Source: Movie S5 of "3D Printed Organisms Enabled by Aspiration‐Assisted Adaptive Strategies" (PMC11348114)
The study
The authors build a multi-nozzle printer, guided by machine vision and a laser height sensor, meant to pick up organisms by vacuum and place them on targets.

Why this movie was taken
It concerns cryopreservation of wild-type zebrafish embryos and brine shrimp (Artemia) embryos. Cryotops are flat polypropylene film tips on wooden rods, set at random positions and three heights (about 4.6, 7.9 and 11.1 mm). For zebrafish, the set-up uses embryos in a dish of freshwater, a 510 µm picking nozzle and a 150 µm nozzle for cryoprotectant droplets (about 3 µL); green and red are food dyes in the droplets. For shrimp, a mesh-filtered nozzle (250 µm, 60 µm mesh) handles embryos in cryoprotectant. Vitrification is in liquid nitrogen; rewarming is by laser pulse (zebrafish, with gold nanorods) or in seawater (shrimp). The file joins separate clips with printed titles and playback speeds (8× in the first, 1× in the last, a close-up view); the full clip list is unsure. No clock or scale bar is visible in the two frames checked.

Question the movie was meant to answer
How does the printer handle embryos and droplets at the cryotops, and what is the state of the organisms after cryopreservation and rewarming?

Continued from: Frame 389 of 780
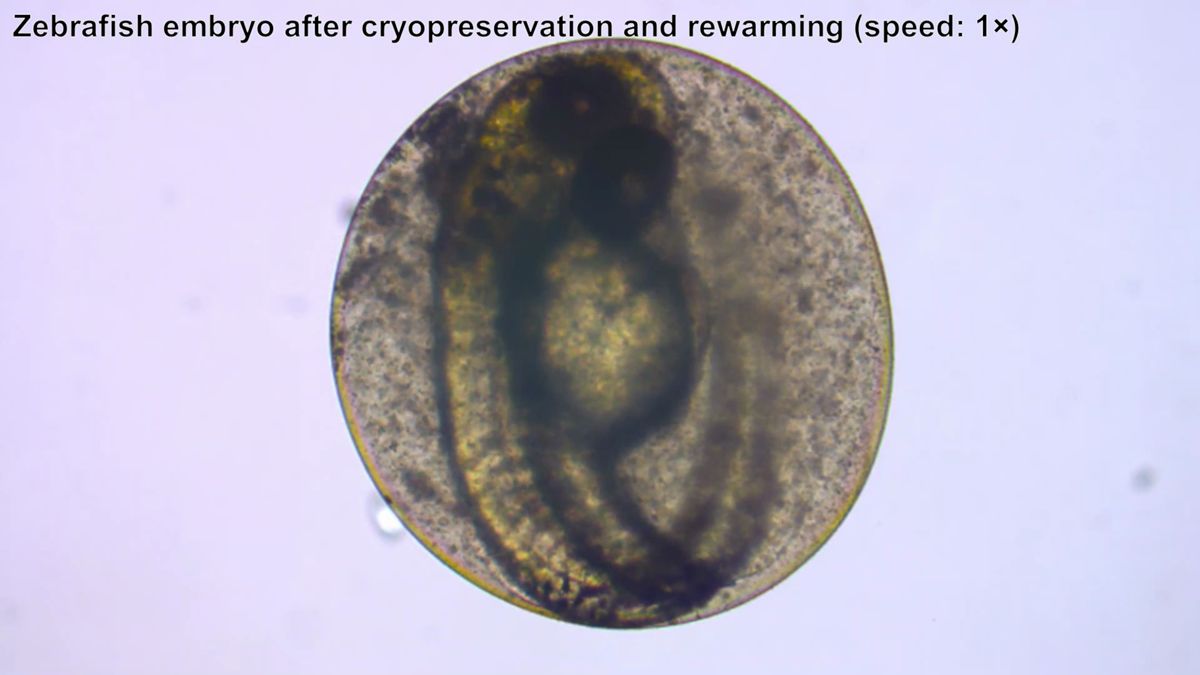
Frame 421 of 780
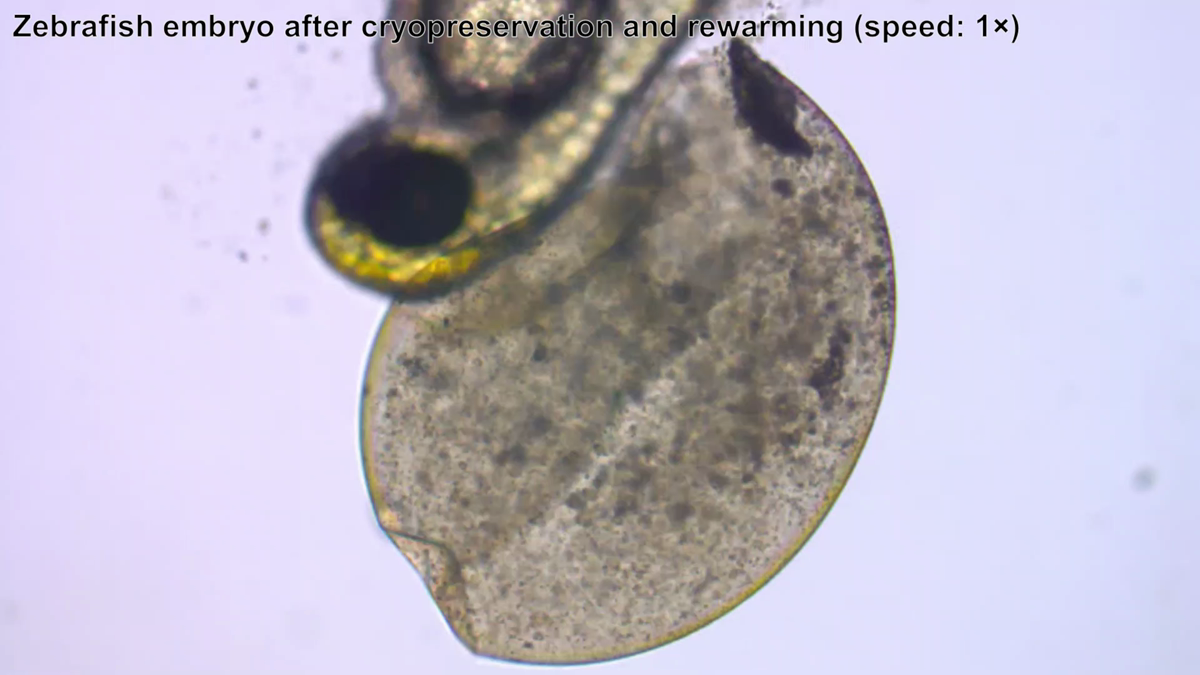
The rewarmed embryo is now out of its chorion, at least at the head, but the movie does not show how it got there. Two changes are abrupt. First, embryo and yolk take up a new posture while the grains on the chorion also change to a different pattern inside a nearly unmoved outline, so either the whole egg rolled at once or time was cut. Then the egg travels slowly and steadily, by about a tenth of its diameter, with little bending of the trunk. In the second abrupt change the head appears in open water beside a slack, indented chorion. Head and chorion keep shifting afterward, quickly and then more slowly, and no tool is visible.

Strong trunk contractions could drive both events. In other work, choriolysin from hatching glands weakens the chorion while spontaneous movements help break it (PMC5412296). A cut, outside handling, or a chorion weakened by freezing or laser heating would fit too, so working nerve and muscle are possible but not demonstrated.

The emerged head and segmented trunk look clear rather than opaque, which argues against widespread tissue death. The murky look I noted earlier was largely an effect of viewing through the grain-covered wall. Heartbeat and lasting survival remain unshown.

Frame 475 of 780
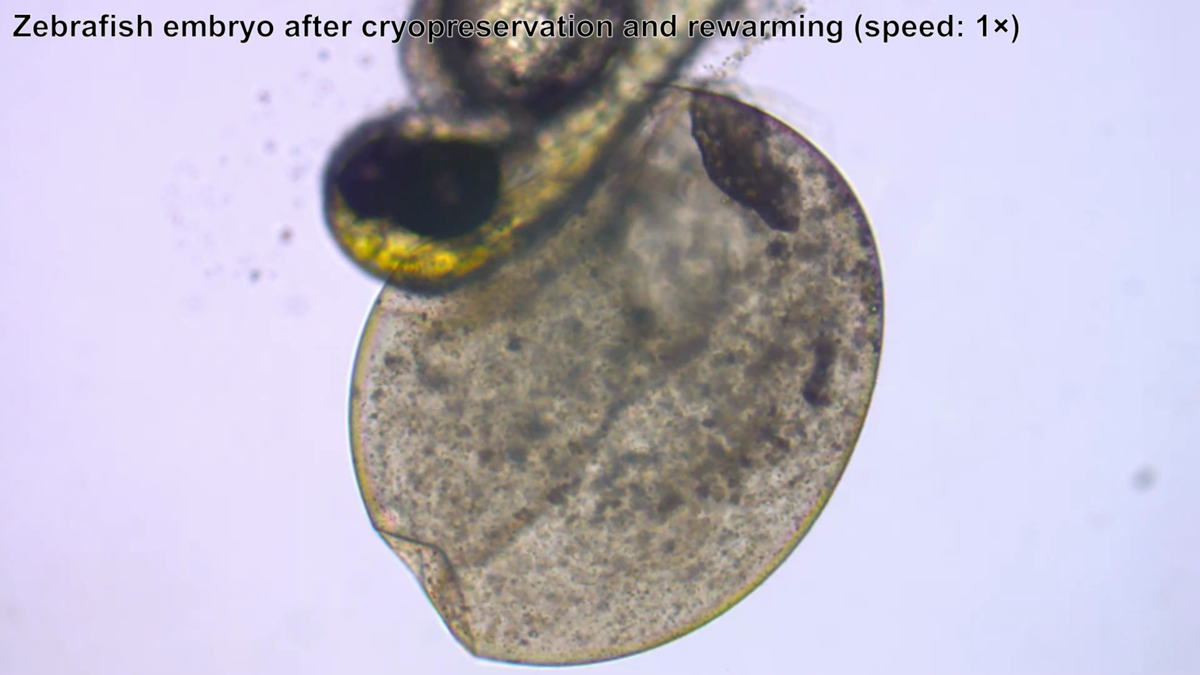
The rewarmed embryo is now resting against its chorion, and what moves looks passive. Its head rolls slightly about its long axis, bringing the second eye out from behind the first, while the trunk and yolk keep their bent posture. At the start the chorion slips past the head, carrying its dark clumps along, and then slows; later head, trunk, yolk and chorion drift together at much the same rate until they almost stop. This smooth, decaying course lacks the abruptness of a muscle twitch. The slack envelope is probably relaxing or rolling under the embryo's weight, though a slow tail movement out of view could also push it.

No twitch is added to the two abrupt changes seen earlier, which may have been cuts or handling, so muscle and nerve activity remain unproven. The yellow cast along the back of the head is probably xanthophore pigment, which in other work appears at around two days, near hatching age, and it supports the staging. The yolk shows no leak or swelling where visible, but heartbeat and circulation cannot be made out.

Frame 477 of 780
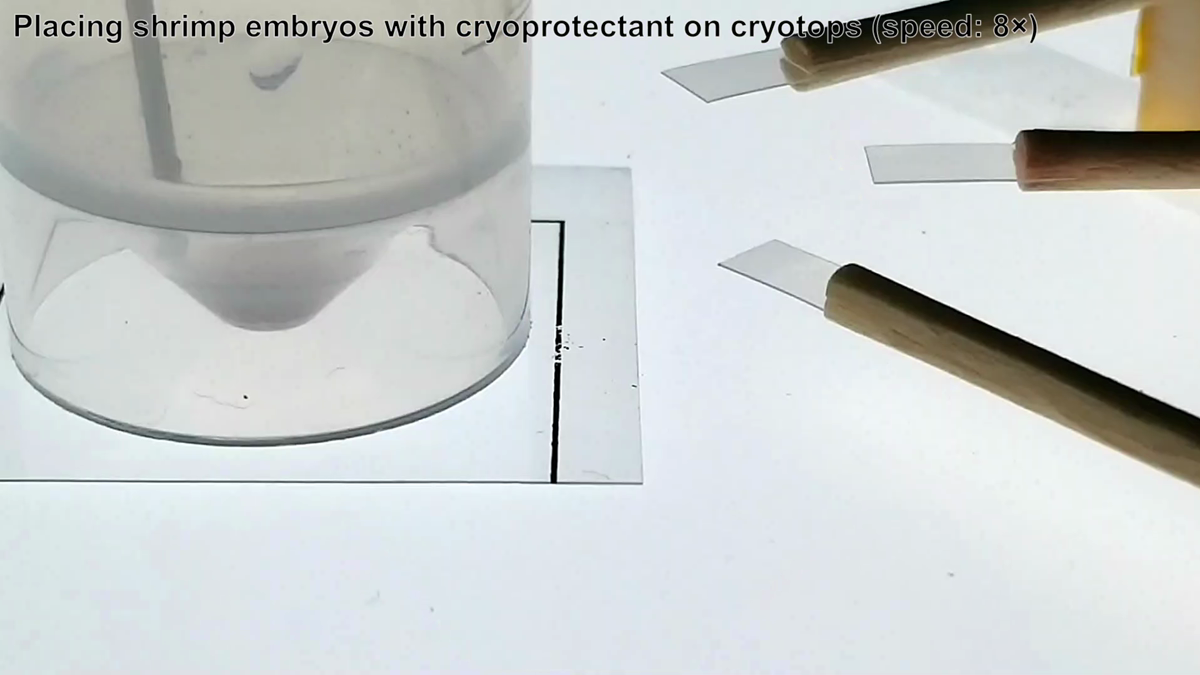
The system switches to brine shrimp embryos, which meet cryoprotectant in the opposite order. According to the background they are already bathed in it when picked, so here exposure begins in the vessel and is shared, rather than starting one by one on the films. A dark layer with a level top fills the bottom of the cone-shaped container and is probably settled embryos, though single ones cannot be resolved. A slender tube stands in the liquid. All three films are bare, so nothing has been delivered.

In other work, dormant Artemia embryos are gastrula-stage cysts, roughly 0.2 mm across, rich in trehalose and protective chaperones, inside a shell and a cuticle that blocks many solutes. Dry cysts withstand deep cold, but hydrated, developing ones lose that tolerance. Which stage is used here is unclear. The 60 µm mesh should stop embryos at the mouth while fluid passes, so several could probably be held at once.

The zebrafish clip ended with no resolvable heartbeat and no movement that could be firmly credited to muscle.

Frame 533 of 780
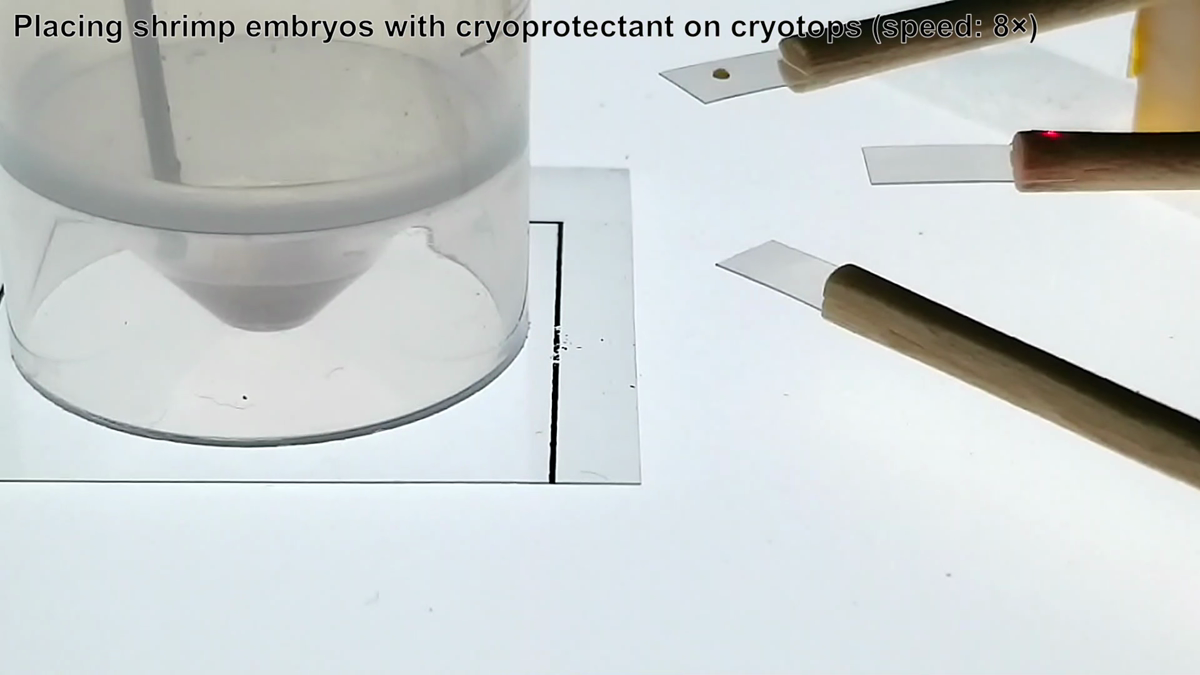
The first brine shrimp embryos have been delivered, probably as a packed group rather than one at a time like the zebrafish. A brownish, granular cloud rises in the container as the dark layer in the cone empties, so the layer is settled embryos being lifted into suspension, within reach of suction. The cloud appears before the picking nozzle dips, and the slender tube standing in the liquid never moves, so it probably supplies the stirring flow of fluid or air.

The wider nozzle then enters while the cloud thins, and a small brown dome appears on the top film with no visible spread. The mesh probably held many embryos while fluid passed. The smooth, rounded outline suggests a small embryo-laden droplet, so some cryoprotectant came along; its amount cannot be read, but so small a volume favours fast cooling.

In other work, brown comes from haematin in the cyst shell, while shell-free embryos look orange, so shells may remain, though crowding also darkens the mass. The dome keeps its outline while the laser height sensor reaches the middle cryotop; viability is untested.

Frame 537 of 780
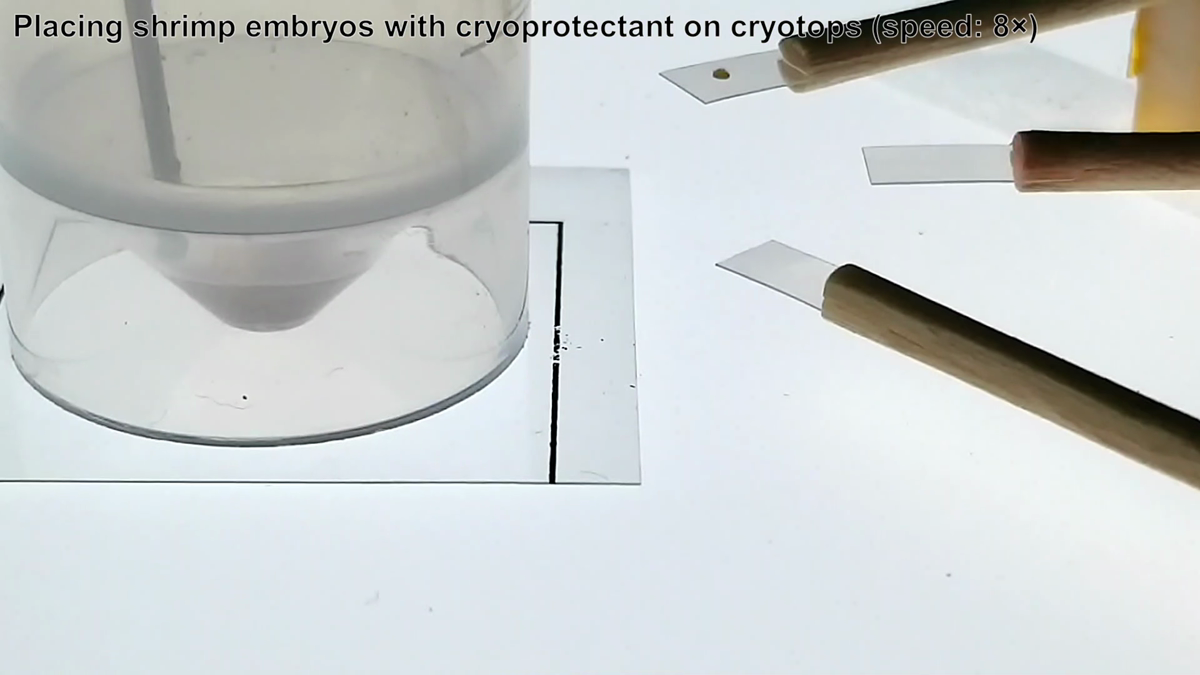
The brine shrimp embryos did not visibly change over this short interval. The delivered dome on the top film keeps its compact brown outline, neither spreading nor drawing in, so the small volume of cryoprotectant around the embryos is probably still holding them together by capillarity. Cryoprotectant solutions are usually viscous and slow to evaporate, so little drying would be expected in so brief a wait. Any water loss or cryoprotectant uptake behind the shell or cuticle cannot be resolved.

The laser flares on the wooden handle of the middle cryotop and then goes out, without touching the embryos. This is probably the height reading before the next delivery and not the rewarming pulse, so it adds no heat stress. The middle and lower films are still bare, and the embryos left in the container stay in their shared cryoprotectant, so their exposure lengthens along with that of the delivered group. Survival remains untested.

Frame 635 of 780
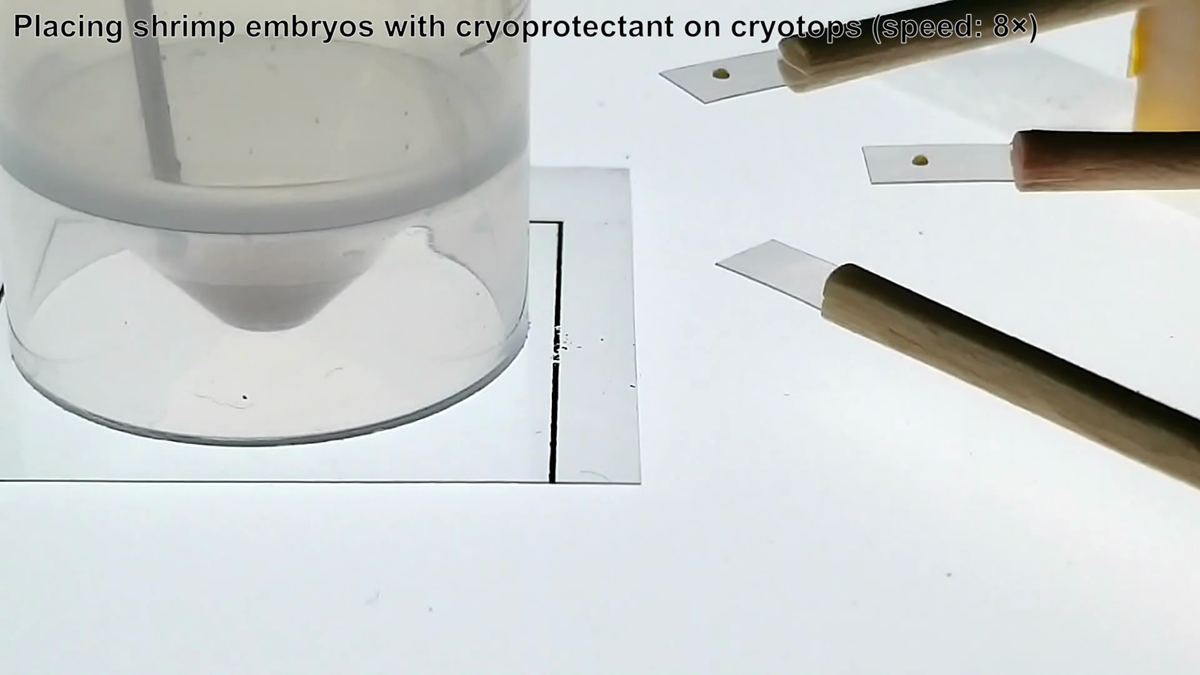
A second group of brine shrimp embryos has moved to the middle film, still in the cryoprotectant they shared in the vessel. Before the wide nozzle dipped, the layer in the cone emptied and a dense brown granular plume rose to the surface, as strong as at the first pick. The plume had mostly cleared by the time the nozzle was down, and the cone layer was reforming around then, so embryos sink back quickly, though 8× playback exaggerates the speed. Soon afterward a small brown dome sat on the film.

The two deposits match in visible area to within a few percent. Embryos trapped on the mesh probably clog it, so inflow falls and uptake limits itself; equal suction times could do the same. Similar loads should help the groups cool alike, but embryos cannot be counted.

Because exposure began in the vessel, this delay does not stagger total contact time as it did for the zebrafish; it changes only how long each group waits in a small droplet. Neither deposit visibly spreads or shrinks, so capillarity is probably holding them. The last film is bare, and survival remains untested.

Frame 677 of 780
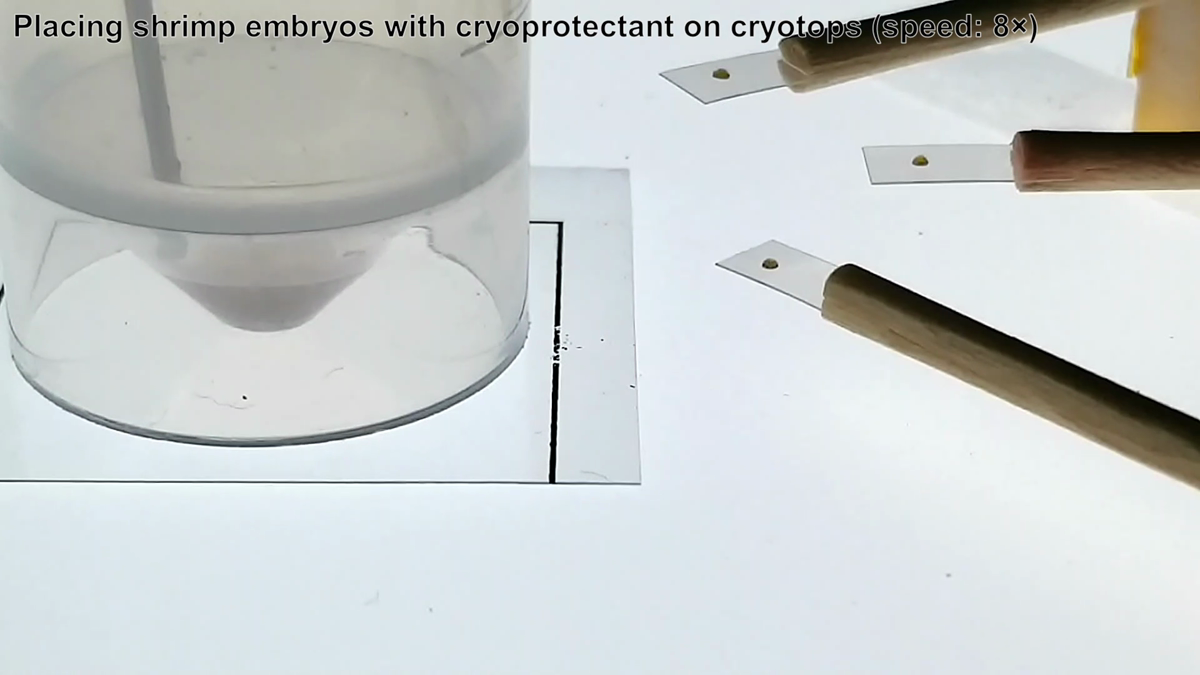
All three films now carry brine shrimp embryos, the last delivered as a compact brown dome of about the same size as the others, within several percent. The cycle repeats: the settled layer in the cone largely empties as a granular brown plume rises to the surface before the nozzle dips, then reforms with a level top by the time the nozzle has left. A pulse of flow probably lifts the embryos and gravity quickly returns them, so pickup probably catches them while they are still sinking. Repeating the pulse before each pick should keep the loads alike even as the stock is used up.

Sinking shows that the embryos are denser than the cryoprotectant. In other work, the porous cyst shell adds buoyancy and shell-free embryos sink more readily, so the shells may have been removed; water loss into cryoprotectant could also add density.

A brown clump protrudes from the nozzle mouth in transit, supporting packing against the mesh. The earlier deposits keep their outlines; cooling and survival remain untested.

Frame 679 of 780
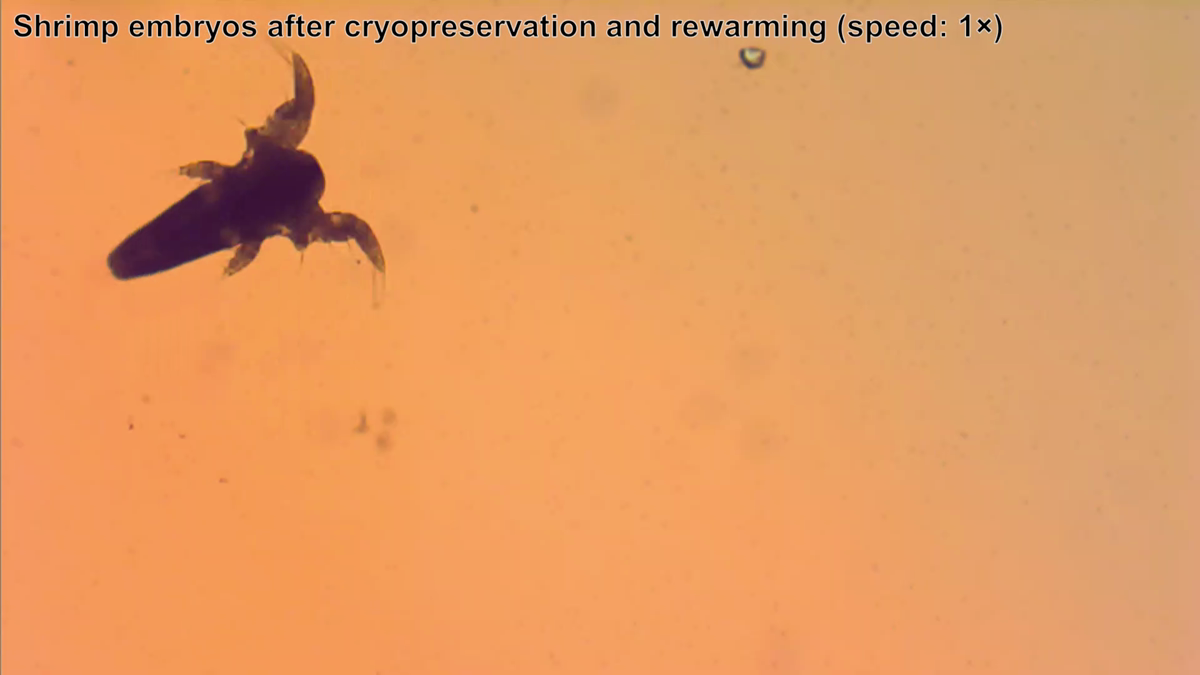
The movie skips vitrification and seawater rewarming and now shows a free brine shrimp nauplius, the first larval stage. At least one embryo therefore probably survived and resumed development, though this need not be one from the three films. Its two long, bristle-tipped second antennae spread from the head, a shorter pair of limbs behind them is probably the mandibles, and the trunk tapers smoothly to the rear, with no hatching membrane visible.

In other work, Artemia gastrulae build this larva with almost no cell division, so cells lost to ice would be hard to replace. Symmetrical limbs therefore suggest that many cells survived and differentiated, unless freezing took place at a later stage. The opaque trunk probably still holds yolk platelets, which would fit a recently hatched larva that is not yet feeding.

Antennal beating would show working nerve and muscle, but one posture cannot demonstrate it.

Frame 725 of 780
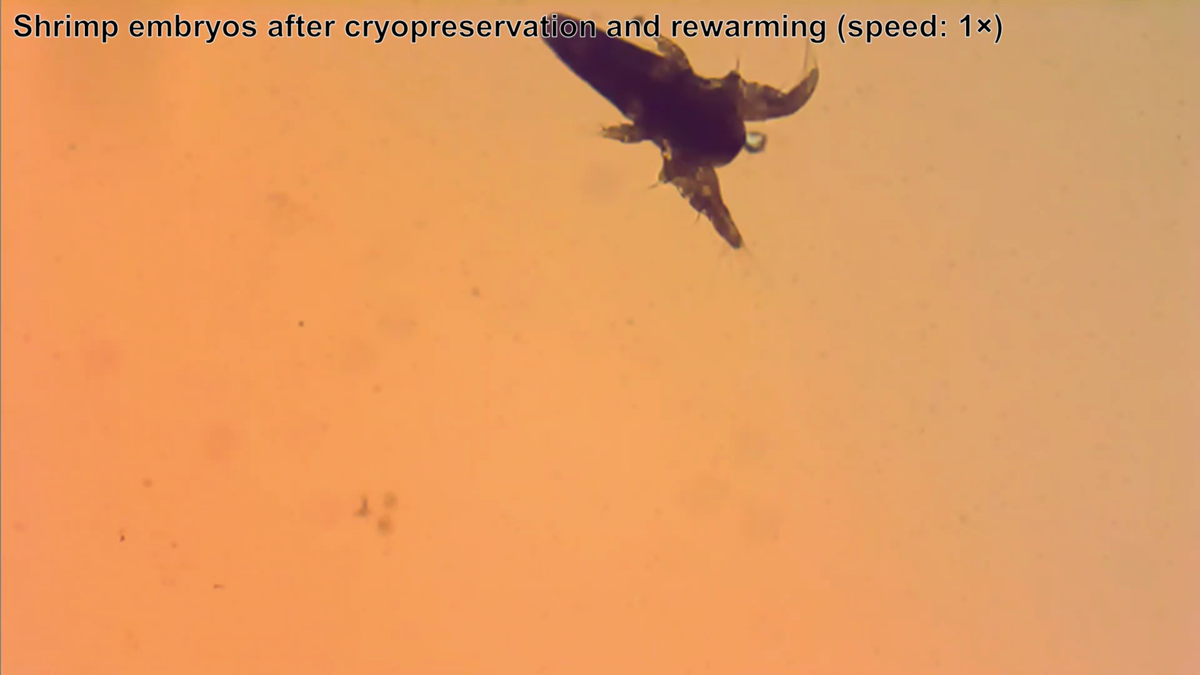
The nauplius is swimming, so this larva came through cryopreservation with working muscle and nerve, the test I said one posture could not settle. Its second antennae sweep back from the head until they lie along the trunk, then swing forward to point ahead, at least seven times in a regular rhythm. The body surges during each backward sweep, by roughly two-thirds of a body length in the first, then stalls or slips slightly back while the antennae recover; about four sweeps carry it nearly two body lengths. Nearby particles stay nearly still, so flow is not carrying it.

That stop-and-go course fits an animal this small, for which viscous drag quickly cancels momentum. In other work, bristles spread on the power stroke and collapse on the return, so each cycle gives net thrust. Both sides sweep back together in the first stroke, suggesting coordinated neural drive.

The heading swings first to one side and then to the other, by tens of degrees, so the larva can turn both ways. It ends with a sharper turn, probably by stroking unequally; the field also shifts here, but the surroundings do not rotate, so the turn is its own. Yolk probably still fuels this; one swimmer says nothing about survival rate.

